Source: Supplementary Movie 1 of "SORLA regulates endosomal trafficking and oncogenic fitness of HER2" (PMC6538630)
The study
HER2 is a receptor tyrosine kinase and oncogene; SORLA is an intracellular sorting protein. The authors study where both proteins are found in human cancer cell lines and change SORLA levels to test what it does to HER2.

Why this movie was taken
To watch both proteins live close to the plasma membrane. The cells are MDA-MB-361, a HER2-amplified human breast cancer line that has HER2 both at the surface and inside the cell, expressing SORLA-GFP (green) from a lentivirus. HER2 is red: surface HER2 was labelled on ice for 1 h with the anti-HER2 antibody trastuzumab coupled to Alexa Fluor 568, then warm medium was added. Imaging is TIRF, which shows only a thin layer next to the coverslip, so signal can enter or leave view by moving in depth. Single merged panel, 166 frames. The methods give one image every 250 ms; no clock is printed, and the time since warming is not stated. Scale bar 1 µm.

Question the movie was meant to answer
How do SORLA-GFP and labelled HER2 behave over time near the plasma membrane, and how do their positions and movements compare?

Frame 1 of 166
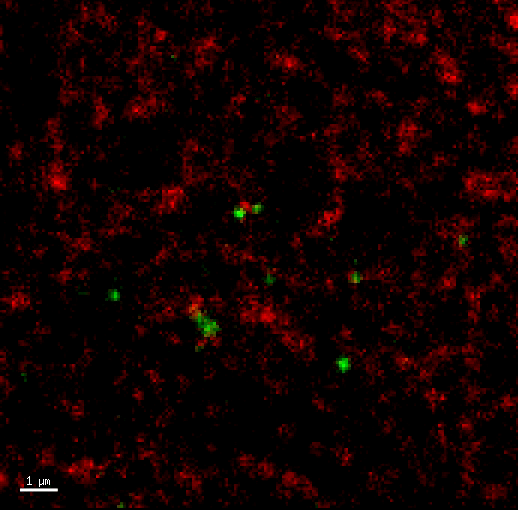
HER2 spreads through the ventral plasma membrane of this MDA-MB-361 cell in an uneven carpet of patches, while SORLA sits in a few compact carriers just beneath or at that membrane. HER2 is a ligandless receptor tyrosine kinase; in other work it internalises slowly and much of what enters is recycled, which keeps surface levels high in amplified cells. SORLA is a transmembrane sorting receptor known to shuttle cargo between Golgi, endosomes and the surface through adaptors on its cytoplasmic tail. Because trastuzumab was bound on ice, when endocytosis is blocked, labelled HER2 began at the surface, and warming lets traffic resume. The movie asks whether this HER2 enters SORLA carriers and moves with them.

At this moment most HER2 has no SORLA beside it, and some SORLA puncta carry little detectable HER2. A few are closely associated: two SORLA puncta flank a HER2 spot, and an elongated SORLA structure nearly a micrometre long overlaps HER2 at one end, probably a tubular endosome or several clustered vesicles. The roughly 0.4 µm puncta are near the optical limit, so they could be single vesicles or small endosomes. One frame cannot separate shared carriers from chance proximity under dense HER2; joint movement would be stronger evidence.

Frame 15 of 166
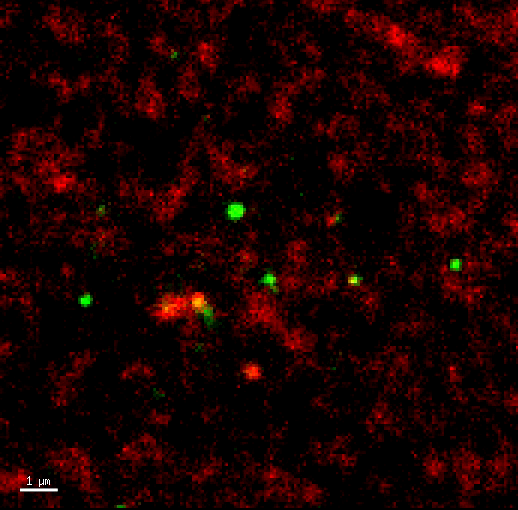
Over about 3.5 s, HER2 accumulates at one end of the elongated SORLA structure, the best candidate so far for a compartment holding both. Between frames 5 and 8 an HER2-rich lobe appears to slide toward that end, closing from about 0.9 to 0.5 µm. By frame 8 the overlapping end is much brighter in HER2, and the lobe, at first poor in SORLA, shows some by frame 12, while the SORLA tail shortens and dims. An HER2-carrying endosome probably moved in and docked against, or partly merged with, the SORLA compartment; tilting of one existing endosome into the evanescent field could look similar.

The other SORLA carriers behave differently. Two travel roughly 0.7 to 0.8 µm without a matching HER2 spot, while a small one near the middle stays almost still with HER2 overlapping it. One of the flanking pair brightens as its partner fades, and another fades from view, consistent with movement in depth. A compact HER2 spot with only a trace of SORLA emerges at frames 13 to 14 and peaks at 15, so HER2 is probably also carried in structures with little SORLA. Shared movement is not yet shown.

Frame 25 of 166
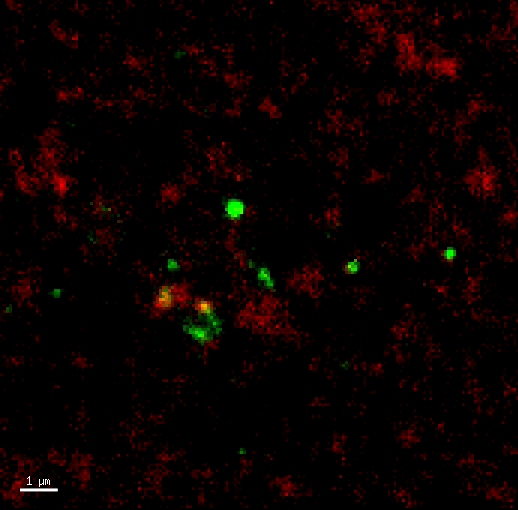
The SORLA compartment opens from a short tail into a ring about 1 µm across, with HER2 still concentrated at one edge. The tail brightens first, then the arc appears around frames 19 to 20 and its rim is clearest by frame 25. This is probably a tubular endosome curling, or the limiting membrane of a larger endosome coming into the evanescent field. HER2 remaining in one spot suggests a subdomain or a docked vesicle, since full mixing should spread it around the ring. The tail's earlier shortening was therefore probably reorientation or movement in depth. SORLA in the neighbouring HER2 lobe dips around frame 23 and recovers by 25, while HER2 dims across the whole field, so this is fluctuation and not fresh loading.

The small overlapping punctum, nearly still before, drifts about 0.35 µm with HER2 still on it, the first hint of shared movement. Another SORLA carrier travels about 0.8 µm, dimming, without visible HER2, while the brightest stays put. The compact HER2 spot fades over frames 16 to 18, so it was a visitor of roughly a second, although a faint spot with both proteins shows at about the same place at frame 20.

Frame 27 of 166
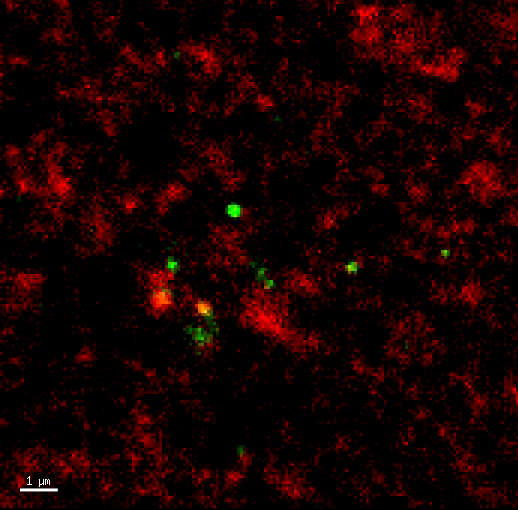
Within half a second, HER2 returns in most of the same membrane patches, so the dip at frame 25 was probably a brief change in illumination or membrane-coverslip distance, not HER2 leaving the surface. SORLA dims in most carriers over the same interval, so shifts toward HER2 cannot be read as cargo loading. The lobe beside the ring still has SORLA but is dominated by HER2 again, as the earlier caution suggested.

The SORLA ring fades into a faint patch and broken arc, while the HER2-rich spot at its edge stays bright and in place. This fits a distinct subdomain or docked vesicle held close to the membrane as the rest of the endosome tilts or retreats.

The elongated SORLA carrier nearby now resolves into two small puncta, possibly by fission, though dimming of a connecting tubule would look the same. Another SORLA punctum appears at frame 26 and almost vanishes at 27 without matching HER2; because SORLA dims generally in that frame, this is a flicker near the detection limit and not evidence that it left. The small HER2-overlapping carrier barely moves, adding little evidence for co-transport.

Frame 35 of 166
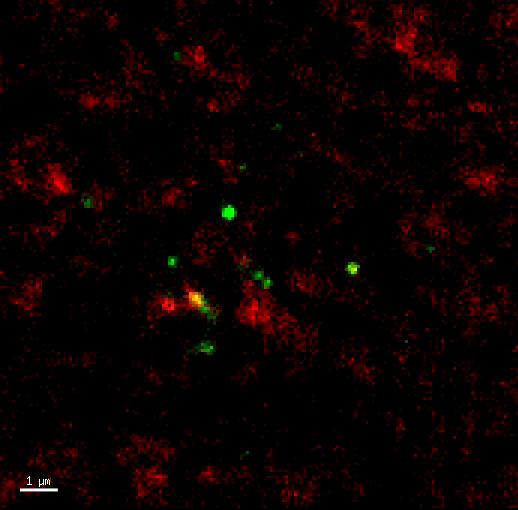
HER2 and SORLA now shift together. The HER2-rich spot moves about 0.3 µm toward the neighbouring HER2 lobe, and the short SORLA tail stays attached to it. This is the best evidence so far for one shared compartment, perhaps an endosome with a tubular extension, although a docked pair or a turning tubule could also move this way. The former ring's other SORLA patch stays behind, with no visible link by frame 30, so it either separated or the connecting membrane left the evanescent field. It fades, then partly brightens again, which favours movement in depth.

The neighbouring lobe keeps HER2 but loses nearly all its SORLA, so that association was temporary. Another SORLA punctum loses its apparent HER2 overlap as it moves about 0.4 µm, so that overlap was probably underlying membrane HER2. The stationary overlapping carrier stays put. The paired puncta remain together, giving no support for fission. HER2 dims broadly, possibly by bleaching, so the shared spot's rising SORLA-to-HER2 ratio does not show sorting.

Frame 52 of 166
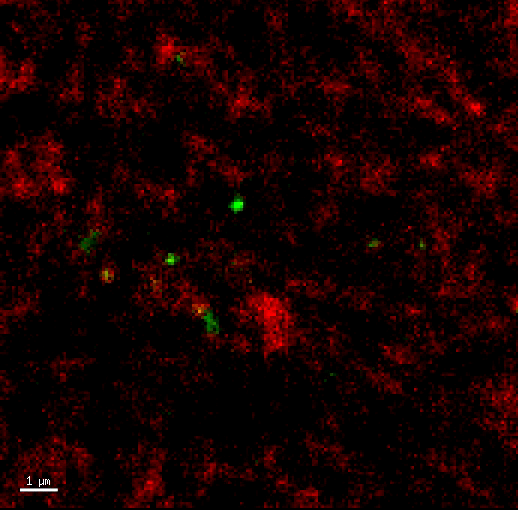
HER2 and SORLA are now seen travelling together in a small carrier. The compact carrier that already held both drifts about 0.85 µm in one direction over roughly 4 s; its HER2 stays with it until about frame 48, then both proteins dim. Steady movement across patchy membrane HER2 makes chance overlap less likely, and probably reflects slow or tethered transport.

In the shared compartment, both signals fall between frames 37 and 41. SORLA then recovers as a tail, but only faint HER2 returns at the same end. HER2 brightens across the field by frame 52, so this loss is local, through exit or tilting in depth, and bleaching no longer explains the earlier broad dimming well.

The neighbouring HER2 lobe moves about 0.6 µm between frames 46 and 49, regaining a little SORLA by frames 48 to 50. A separate compact carrier with both proteins appears at frame 50, more than 1.5 µm away, while the lobe is still in view, so these are two structures. It emerges near a bright SORLA carrier that had just faded, probably by rising from depth. The lobe dims by frame 52. The paired SORLA puncta and the ring's remnant leave view.

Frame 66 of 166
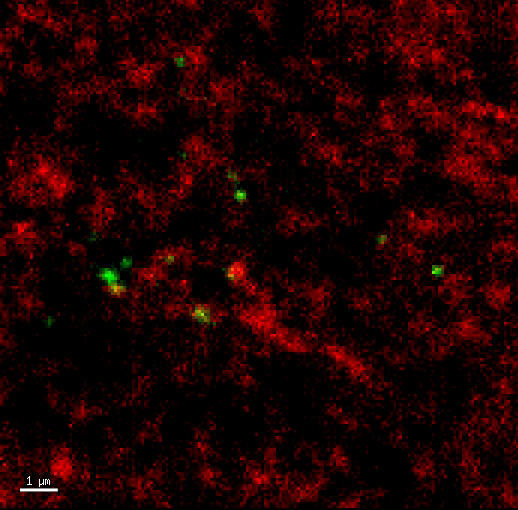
SORLA carriers now make brief, changing contacts with HER2-rich structures, and one SORLA carrier comes apart in view. Around frames 57 to 61 it brightens and lengthens against a compact HER2 spot. At frame 62 it bends into two lobes, at 63 these are two puncta, and at 64 they are about 0.65 µm apart; the free one fades as it moves on at 65. HER2 stays behind with a little SORLA at its edge. This fits fission of a SORLA tubule leaving HER2 in the parent structure, or two docked vesicles parting.

The small carrier holding both proteins drifts about 0.6 µm by frame 57. Another SORLA carrier then moves about 0.8 µm and abuts it by frames 64 to 66; tethering is possible, fusion is not shown. The long-followed SORLA tail shortens into a compact spot overlapping HER2, so its earlier HER2 loss was more likely tilting or depth movement than permanent exit. The brightest stationary SORLA carrier loses most of its signal in one frame, at 56, without spreading, and only partly recovers, again suggesting movement in depth.

The broad HER2 patch narrows into a streak nearly 4 µm long with almost no SORLA, probably a plasma-membrane fold or shifting adhesion to the coverslip rather than an endosome.

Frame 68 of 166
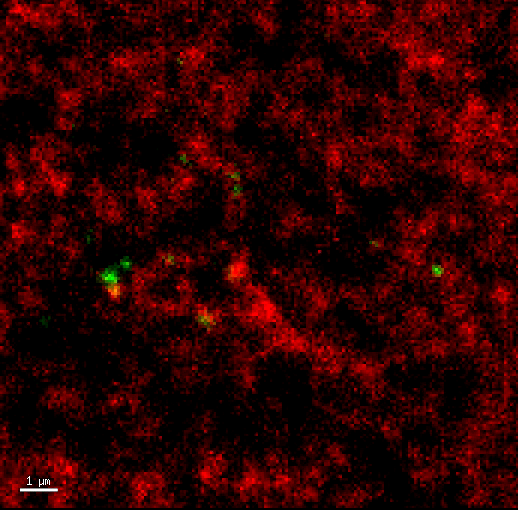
HER2 and SORLA keep their arrangement in the main shared cluster over this half second: a SORLA-rich body has an HER2-containing spot at one end and a smaller SORLA punctum at the other. The HER2 end looks redder but barely moves, so this fits a persistent subdomain or docked vesicle and shows no new mixing or separation.

HER2 dips slightly at frame 67, then brightens across the whole field by frame 68, too fast and too widespread for delivery of receptor to the surface. Several SORLA carriers dim meanwhile, although the stationary one stays bright. The cell simply settling closer to the coverslip should brighten both proteins, so fluctuating illumination or detection is at least as likely. The apparent gain of HER2 over SORLA in the other shared spots is therefore not evidence of sorting.

The HER2 streak broadens and blends into surrounding patches at its far end, still without SORLA, supporting surface membrane rather than an endosome.

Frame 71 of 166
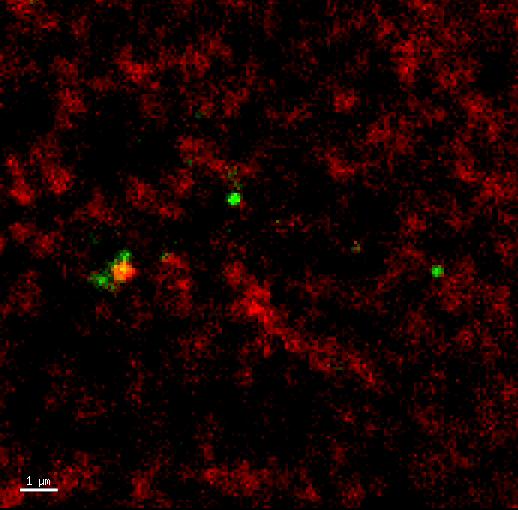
HER2 and SORLA rearrange within their main shared cluster. Through frame 69 HER2 stays at one end of the SORLA body, but by frame 70 a larger HER2 spot sits between the body and its smaller SORLA punctum, with weak HER2 still at the old site. By frame 71 this spot is brighter, overlaps SORLA and has a SORLA-rich arm on either side, about 0.6 µm from the original position. HER2 dims across the rest of the field, so this gain is local. A second HER2-carrying vesicle probably docked or rose into view, although the endosome could have pivoted; fusion is not shown. HER2 is therefore less fixed to one end than the last note suggested.

The shared carrier between this cluster and the HER2 streak loses both signals by frame 71, consistent with moving deeper. One member of the faint SORLA pair brightens several-fold within one frame, essentially where it already sat and close to where the brightest stationary carrier was before. Probably the same SORLA carrier swings back toward the membrane, since no new arrival is seen. It shows no clear HER2, so SORLA also waits near the surface without detectable labelled HER2.

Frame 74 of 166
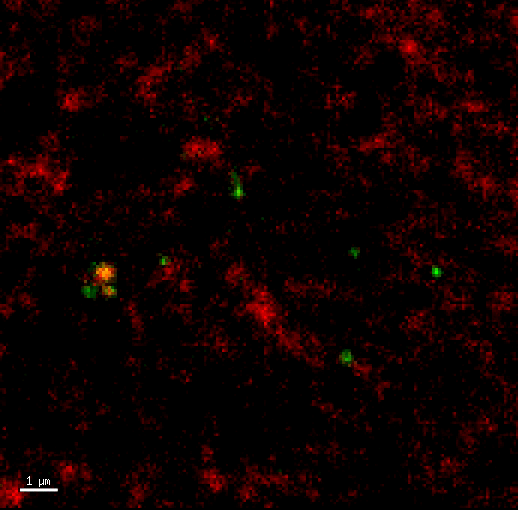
HER2 and SORLA move together as the main shared cluster rearranges. Over about 0.75 s, the HER2-rich spot shifts roughly 0.5 µm, fastest at first, and the SORLA arm ahead of it moves about 0.3 µm in much the same direction. The trailing SORLA arm fades. A second spot holding both proteins becomes distinct again by frame 73, within about 0.1 µm of where the cluster's HER2-bearing end sat before frame 70. It is therefore probably that original end showing again and not a new bud, which supports the idea that the larger HER2 spot was an extra vesicle that docked or rose beside it. The whole looks like a cluster of attached endosomes being pulled and turned. HER2 stays bright here while the surrounding carpet dims, so this spot is not merely overlying membrane.

A SORLA carrier appears over the HER2 streak, barely visible at frame 72 and clear by 73, probably rising from depth. Its early HER2 overlap then weakens as the streak dims, so loading is not established. The SORLA punctum that had just brightened dims and shows a short tail toward its faint neighbours, resembling tubule alignment or docking, still without clear HER2.

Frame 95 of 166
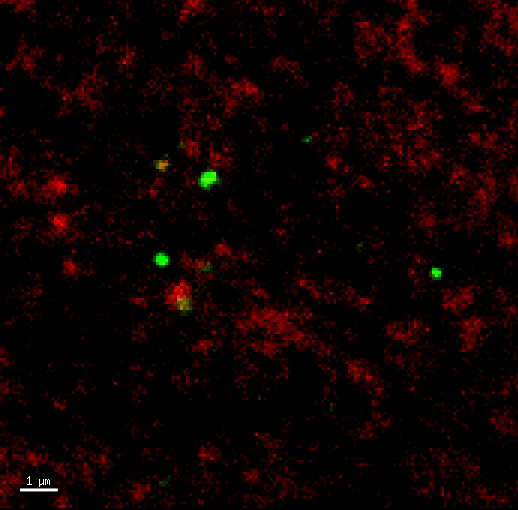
HER2 and SORLA now leave the main shared cluster together in one carrier, while a SORLA-rich body takes a different path. The body brightens beside the HER2 spot at frame 78, and the two separate: about 0.75 µm apart at frame 81 with little overlap, about 1.5 µm by 85, on diverging paths. The HER2 spot is dim until frame 83, then brightens with SORLA overlapping it. It moves about 1 µm between frames 77 and 88, consistent with cytoskeletal transport. So at least part of the cluster was separable: docked vesicles came apart, or an endosome divided. The SORLA body vanishes within one frame, at 86. By frame 91 the HER2 carrier dims and has lost more SORLA than HER2, through sorting or depth movement.

Two SORLA carriers brighten without clear HER2; one stays in place and the other drifts about 0.6 µm. Near the stationary one, an HER2 structure gains SORLA at one edge after frame 85, resembling docking or a subdomain. The HER2 streak broadens into a patch, again fitting surface membrane.

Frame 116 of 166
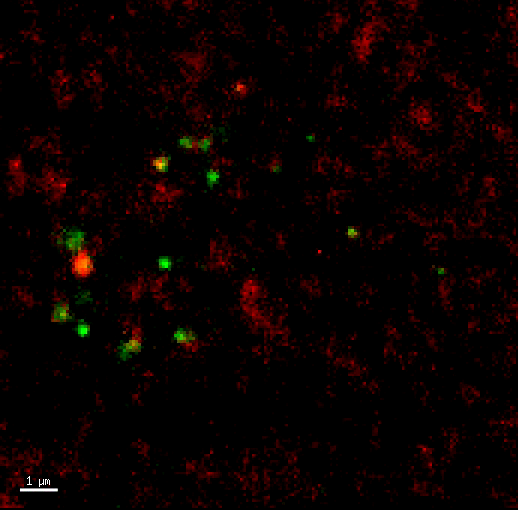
HER2 and SORLA now come into view together in an unusually bright compartment, probably a large endosome or tight vesicle cluster. It is absent at frame 102 but already bright in HER2 at 103, with no visible lateral approach, so it most likely rose from deeper cytoplasm. It emerges about 0.3 µm from where the HER2 carrier that left the cluster had faded, so it may be that carrier returning. Its HER2 far outshines the nearby membrane patches, making chance overlap unlikely. SORLA is weak at first and strong by frame 106. The compartment moves about 0.5 µm by frame 107, then nearly stops beside a SORLA-rich body, and the two stay adjacent through frame 116, consistent with docking or linked subdomains. After frame 113 its SORLA falls by nearly half and its HER2 spot shrinks, so sorting and depth movement remain possible.

More SORLA carriers gather nearby. One with HER2 at its edge moves about 0.8 µm between frames 113 and 116, near motor speed, keeping both proteins; another stays still as HER2 becomes visible beside it. The small stationary shared carrier regains SORLA while keeping HER2. The HER2 structure with SORLA at its edge at frame 95 loses that SORLA by 102, so that contact was brief.

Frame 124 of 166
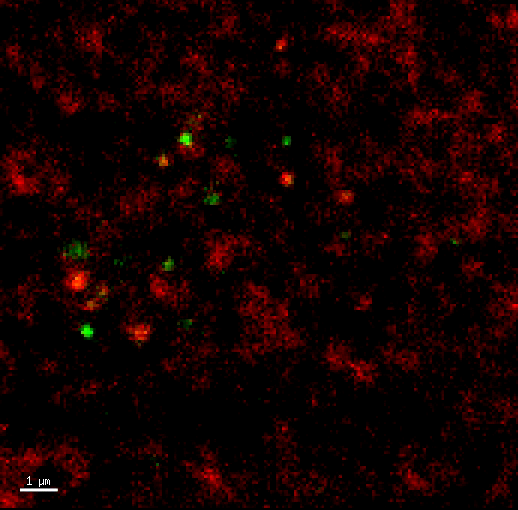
HER2 and SORLA now share a directed run. A small HER2 spot with weak SORLA travels about 1.6 µm in 2 s, keeping nearly one heading. Its average of 0.8 µm/s fits microtubule motor transport, though microtubules are not labelled.

The large HER2-rich compartment shifts about 0.5 µm and its SORLA-rich neighbour about 0.3 µm in the same general direction, so the gap between their centres widens from about 0.6 to 0.8 µm. This fits a loose tether or shared drift better than one rigid structure. A carrier with both proteins moves about 0.5 µm toward them and brightens by frame 119. It loses most HER2 by frame 120, stays HER2-poor when the surrounding membrane HER2 rebounds at 121, then fades to a faint streak. Sorting, brief overlap of separate vesicles or depth movement could explain this; cargo transfer is not shown.

Nearby, a carrier gains SORLA over its HER2 through frame 120, then becomes HER2-dominant by 124. Several other SORLA carriers dim too, so this is weak evidence of sorting. The stationary SORLA carrier stays bright without HER2.

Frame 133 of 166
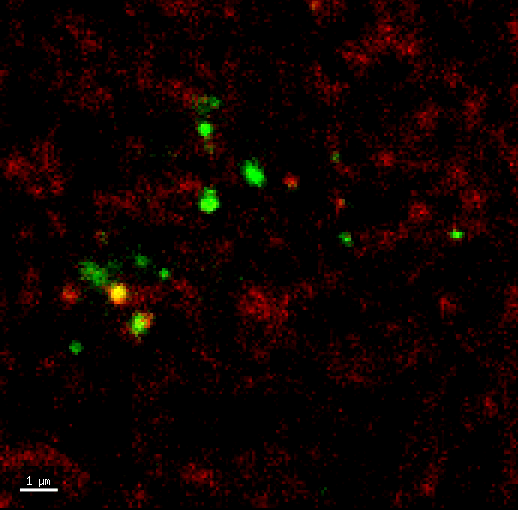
HER2 and SORLA now brighten together in the carrier that had faded to a faint streak. Between frames 125 and 129 it becomes compact, and by frame 133 it is strongly positive for both, about 0.6 µm from its starting place, while HER2 in the surrounding membrane dims. The joint recovery favours an endosome turning or rising back toward the membrane, so its earlier HER2 loss was probably not lasting sorting or transfer. A nearby carrier regains SORLA in one frame after looking HER2-dominant, too fast to suggest sorting, and keeps HER2 at one edge.

The SORLA-rich body swings about 0.7 µm toward the compact carrier, keeping its distance from the now-dimming HER2-rich compartment. Their edges meet, but fusion is not shown.

Two other SORLA carriers become very bright without clear HER2, one in place over 2 s, the other within about 0.5 s. Both probably approach the membrane from below; no spreading signal indicates exocytosis.

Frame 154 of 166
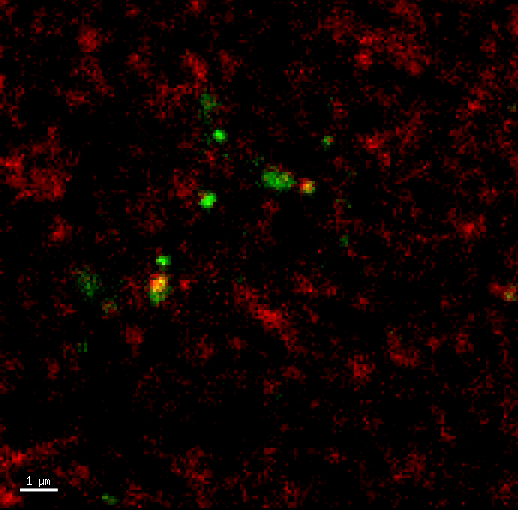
HER2 and SORLA stay together in the compact carrier until it vanishes. It is brightest around frames 136 to 139 and drifts about 0.4 µm by 143, with the SORLA-rich body beside it shifting the same way. Within the next second it loses nearly all of both signals, while the body remains, dimmer. With no visible spread into the membrane, retreat inward is likelier than exocytosis, and the pair was probably only docked.

Another SORLA carrier and an HER2 spot close from about 1 µm to 0.5 µm by frame 140, as the carrier moves toward the spot. They remain adjacent, and the HER2 spot shows more SORLA from frame 136. This suggests docking or tethering; exchange is possible, but the gap widens slightly, to about 0.75 µm, by 154, so fusion is unsupported.

A shared structure emerges beside a nearly stationary SORLA punctum, HER2 showing first at frames 141 to 142 and SORLA from 143, and brightens in both by 154, with HER2 concentrated toward one end. It probably rose from depth, perhaps the carrier lost nearby before 137. The SORLA carrier that had brightened in place before frame 133 loses its short extension by 141, through retraction, detachment or tilting.

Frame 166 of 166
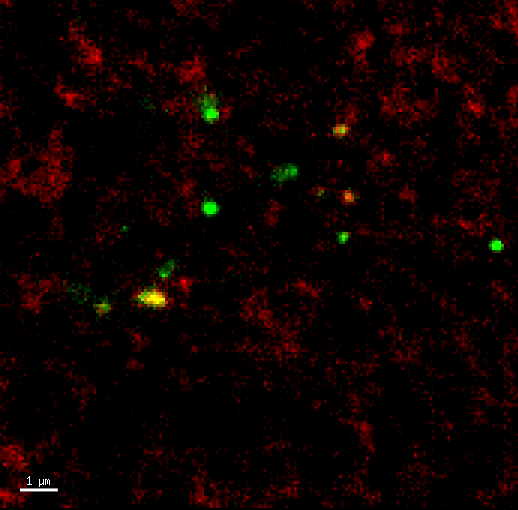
HER2 and SORLA turn together in the shared compartment that came into view before frame 154. It keeps one orientation, with HER2 toward one end, until frame 159, then swings through roughly 60 to 80° within about half a second by frame 161. Afterwards the two proteins overlap along most of its length, most fully at 164 to 166. This strengthens the case for one endosome or tightly joined vesicles. Because the overlap improves as it turns, orientation explains it at least as well as mixing, and carpet HER2 fluctuates too much to read sorting from the ratio.

The HER2 spot beside the other SORLA body fades after frame 163 while the gap widens from about 0.7 to nearly 1 µm, so that contact was temporary docking or proximity. Another spot with both proteins brightens beyond it.

SORLA also travels without clear HER2: a punctum covers about 0.8 µm in 0.75 s by frame 164, consistent with motor transport. A bright SORLA punctum then sits at the edge of a diffuse SORLA patch at 166, probably the same one, although another flashes nearby at 165. The SORLA carrier that had brightened in place stays HER2-poor.

Overall, a subset of HER2 shares SORLA carriers and moves with them, while most stays in the surface carpet.

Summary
In this cell, HER2 lies mostly in the ventral plasma membrane, while SORLA marks scattered endosomes or vesicles close beneath it. After trastuzumab binding on ice, warming lets traffic resume, so labelled HER2 inside moving carriers probably came from the surface, although uptake itself was not seen. Over about 41 s the HER2 carpet fluctuates in brightness, with little matching change in SORLA, but keeps many of its patches, while SORLA carriers pause, drift, run, and appear or vanish in depth.

From 0 to 8.5 s, HER2 occupies one end of a SORLA compartment that opens into a ring near 6 s and then partly separates or tilts away. A small carrier takes both proteins about 0.85 µm by 12.75 s. Near 15 s a SORLA carrier splits in two beside an HER2 spot, which stays behind. Around 17 to 22 s a shared cluster rearranges and comes apart. A large HER2-rich compartment arrives near 25.5 s, perhaps a returning carrier, and associates with a SORLA-rich body. A fast shared run follows by 31 s. Near 40 s one shared compartment pivots within about half a second, and both proteins then overlap along most of it.

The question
The movie answers partly. A subset of HER2 shares mobile compartments with SORLA: both move together in frames 35–48, 71–74, 84–88, 113–124 and 159–166, from slow drift to about 0.8 µm/s or slightly faster. Across all frames, about 23% of SORLA punctum sightings have HER2 well above its surroundings, against 1 to 3% at displaced positions, so this is not chance overlap. About half of the brighter SORLA sightings have almost no HER2, which also argues against signal leaking between channels, and only about 5% of HER2 signal lies at or beside SORLA. Shared movement cannot always distinguish one endosome from docked vesicles. Signals lost in depth leave destinations unknown. Neither endocytosis nor exocytosis was clearly seen, and one cell with added SORLA cannot show whether SORLA directs HER2 traffic. In later work SORLA binds HER2 directly, more strongly at endosomal pH, and is thought to favour its recycling from Rab4 endosomes [PMC7892347]. The label follows the antibody, which in another study separated from HER2 inside cells after 1 to 2 h [PMC7551206]; the time since warming is not given here.

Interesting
1. HER2 and SORLA often sit side by side within a shared structure (frames 25, 71, 116), yet overlap more fully at 166, just after one compartment turns. This could mean sorting subdomains seen from different angles, or separate tethered vesicles. In the study's companion confocal movie, ring-shaped endosomes in the cytoplasm carry the two proteins on partly separate arcs, which favours subdomains. Moderately sure of the pattern, less sure of its cause. Simultaneous two-colour super-resolution imaging or correlative electron microscopy could decide.

2. SORLA carriers, several with HER2, crowd one region around frames 108 to 134, roughly twice as many as at the start, then thin out again by the end. A crowding that reverses within seconds fits a group of endosomes rising into view better than steady gathering as uptake proceeds. Low confidence, with one cell and a short movie. Volumetric imaging from a known warming time, with and without microtubule depolymerisation, would test this.

3. HER2 patches recur in place throughout, including the one that becomes a streak near frames 66–71, while staying largely SORLA-free; the average pattern of the last 10 s still resembles that of the first 10 s. They could retain HER2 in membrane folds, or simply mark close membrane contact. Fairly sure of persistence, unsure of retention. A membrane dye would test topography, and photobleaching recovery would test HER2 exchange.

